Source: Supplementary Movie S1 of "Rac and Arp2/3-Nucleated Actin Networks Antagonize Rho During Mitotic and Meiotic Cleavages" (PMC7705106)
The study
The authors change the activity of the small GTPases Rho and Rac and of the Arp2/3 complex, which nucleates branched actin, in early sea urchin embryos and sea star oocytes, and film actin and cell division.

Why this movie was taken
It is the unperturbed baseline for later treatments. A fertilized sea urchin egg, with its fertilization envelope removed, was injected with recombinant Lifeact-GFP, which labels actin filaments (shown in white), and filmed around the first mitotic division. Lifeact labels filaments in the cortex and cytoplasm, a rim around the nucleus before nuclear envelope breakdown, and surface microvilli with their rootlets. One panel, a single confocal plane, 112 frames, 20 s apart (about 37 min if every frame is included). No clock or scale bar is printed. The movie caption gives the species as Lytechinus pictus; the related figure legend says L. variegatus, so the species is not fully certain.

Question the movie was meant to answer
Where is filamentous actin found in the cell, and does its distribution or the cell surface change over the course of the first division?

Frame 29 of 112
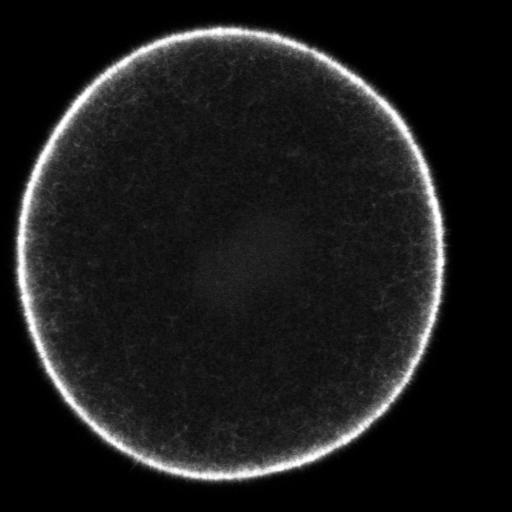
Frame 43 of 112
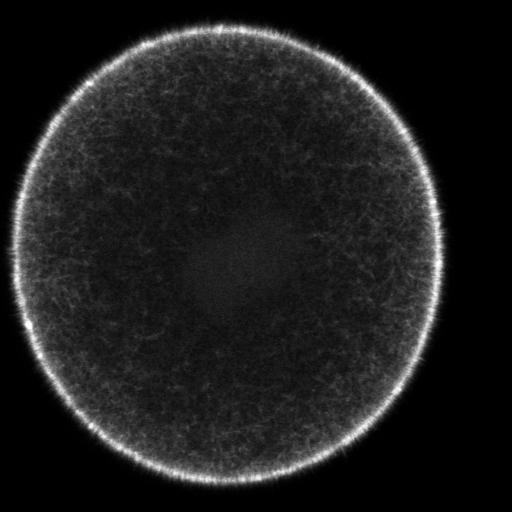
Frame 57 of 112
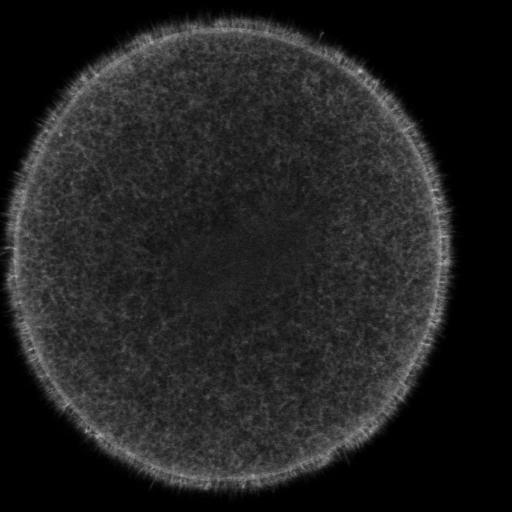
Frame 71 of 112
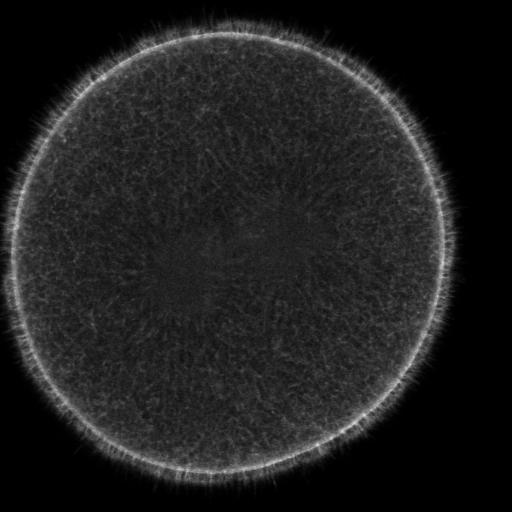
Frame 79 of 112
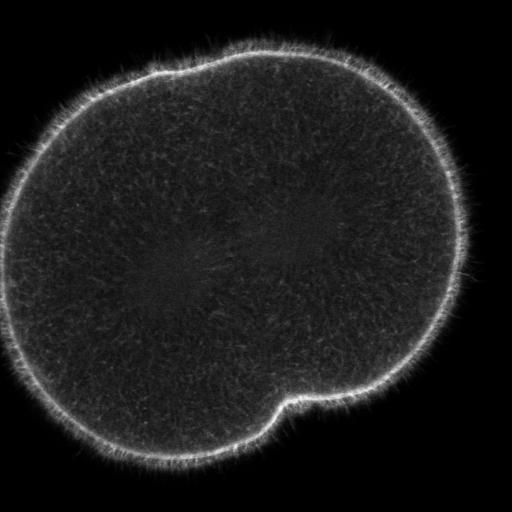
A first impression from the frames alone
The actin network spreads from the cortex inward, then becomes radial and clears around the asters first. Seen: strands appear beneath the cortex (frames 29 to 39), thicken there (frames 42 to 48) and reach the spindle edge by about frames 51 to 57. From about frame 61 the radial pattern and clearing begin around the filament-poor lobes, while the cortical line recovers. The build-up and the reorganisation therefore have opposite spatial origins. Inference: release or nucleation at the cortex may start the network, while asters organise its removal. An inward-travelling mitotic signal is another option, and would be notable because mitotic waves in large eggs are usually thought to start centrally.

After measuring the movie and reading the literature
Actin meshwork builds inward, then aligns around asters
In a dividing sea urchin egg the internal actin meshwork builds up first under the surface and deeper about three minutes later, then lines up around the two spindle-pole asters, but it does not fade from the asters first; the inward delay was strong in three of the five eggs measured and slight in two.

What cannot be settled comes first: these movies have no microtubule channel, no photoactivated actin and no cell-cycle reporter, so every cause below is untested.

During metaphase the egg's bright actin rim dims, microvilli lengthen and a filament mesh fills the cytoplasm. The reader proposed that the mesh spreads inward, turns radial, and then clears around the asters first.

The inward spread is real in this egg. Half-rise is at frame 43 under the cortex and about 53 at 170 px depth, each depth scaled to its own amplitude; texture agrees, as do 12 of 12 sectors, about 158 s per 100 px. Periphery precedes centre in 5 of 5 cells, but strongly in only 3: this egg, the Rho-inhibited egg and the activated-Rac egg, whose signal is weak. The wild-type Rac control and the double mutant show 1-2 frames of delay. A steep front is therefore not shown to be the rule.

Filaments are not sliding inward. My first displacement test used too narrow a window. Repeated with a wider one, it gave -0.05 to 0.09 px per frame against a front of 12-13, while imposed shifts of 4 and 12 px were recovered; the Rho-inhibited egg moved slightly outward. Local assembly is the simplest inference, but a spherical estimate has the outer band losing about half of what the interior gains, so recycled cortical material may contribute.

Radial order does arise around the asters, and centres rotated by 90 degrees show none. Here it is first near the asters and later farther out. That outward spread was seen in 1 of 3 cells: in the Rho-inhibited egg order appears over a wide range together, and in wild-type Rac it is weak.

Aster-first clearing fails. The signal falls by 20% at frames 68-69 away from the asters and 71-74 beside them; the Rho-inhibited egg loses its outer mesh first and its aster regions about ten frames later. No cell of 2 by aster distance, or of 5 by depth, clears from the centre. The dark lobes were never filled. Build-up and removal do not have the opposite origins proposed.

The source paper already says that cytoplasmic actin increases 'initiating at the cortex and accumulating inward up until anaphase onset', with kymographs of this egg. Random-to-radial entrainment of F-actin in asters is known from Xenopus extract. The supplementary figures do not show this experiment. A mitotic signal moving inward has precedents for peripheral starts but no evidence here. What remains new is modest: a measured delay, no flow, and no aster-first clearing.

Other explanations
(1) Actin subunits or Lifeact freed from the dimming cortex, diffusing inward and repolymerising or rebinding. For: rim dims as the interior brightens; outer loss 482M against interior gain 940M in a spherical estimate. Against: gain is about twice the loss. Not excluded; about 0.4 as a contributor (compatible with in-place assembly).
(2) Inward flow of intact cortical filaments. Against: no net motion in the main egg, slight outward motion in C3, with 4 and 12 px control shifts recovered in the main egg (12 px only in C3). About 0.03.
(3) Inward-travelling cell-cycle signal, e.g. Cdk1 declining first at the periphery. For: nuclear-derived Cdk1-cyclin B gradient times the starfish contraction wave; extract waves can begin at boundaries. Against: no reporter; rise begins around frame 35-40, well before anaphase; near-simultaneous in WT Rac. About 0.1.
(4) Asters drive an outward clearing. Against: 0/2 cells by aster distance, 0/5 by depth; C3 clears in the opposite order. About 0.04. Asters may still limit filling at their centres.
(5) Optical or focus artefact. Against: texture and mean agree, 12/12 sectors in two cells. About 0.05.

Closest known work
Nearest, opened: PMC7705106, the source paper; same movie, same cortex-to-centre accumulation, peak after anaphase onset and dissipation. Left as new: measured delay, absence of net inward texture motion, aster-centred order, and the finding that clearing is not aster-first.
PMC7759381 (opened, passages): Xenopus extract with Lifeact; F-actin goes from random to radial inside asters and is disassembled at interaction zones. Same kind of alignment; differs in system and in having no cortical onset.
PMC5636809 (opened, passages): starfish oocyte contraction wave timed by a Cdk1-cyclin B gradient, 42 um/min; cortical Rho contraction in meiosis, so an analogy only.
PMC7314552 (opened, passages): extract mitotic waves from nuclei or boundaries depending on geometry.
PMC8065111 and PMC7755385 (abstracts only): astral inhibition of polar cortical actin; nuclei and centrosomes as pacemakers.

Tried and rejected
Aster-first clearing: rejected, 0/2 by aster distance, 0/5 by depth. Inward flow: rejected after widening the search window and adding synthetic shifts (the first test, a check, could not have seen a 12 px/frame motion). Radial order from round-cell geometry: rejected in the main egg by rotated centres; not repeated in C3. Outward spread of order as a general rule: not supported by C3. First S3 depth analysis let panels touch and clipped bins; replaced by a check. S4: unreadable. Background-corner correlation: uninformative. Zebrafish bulk actin waves: searched, not found in the index.

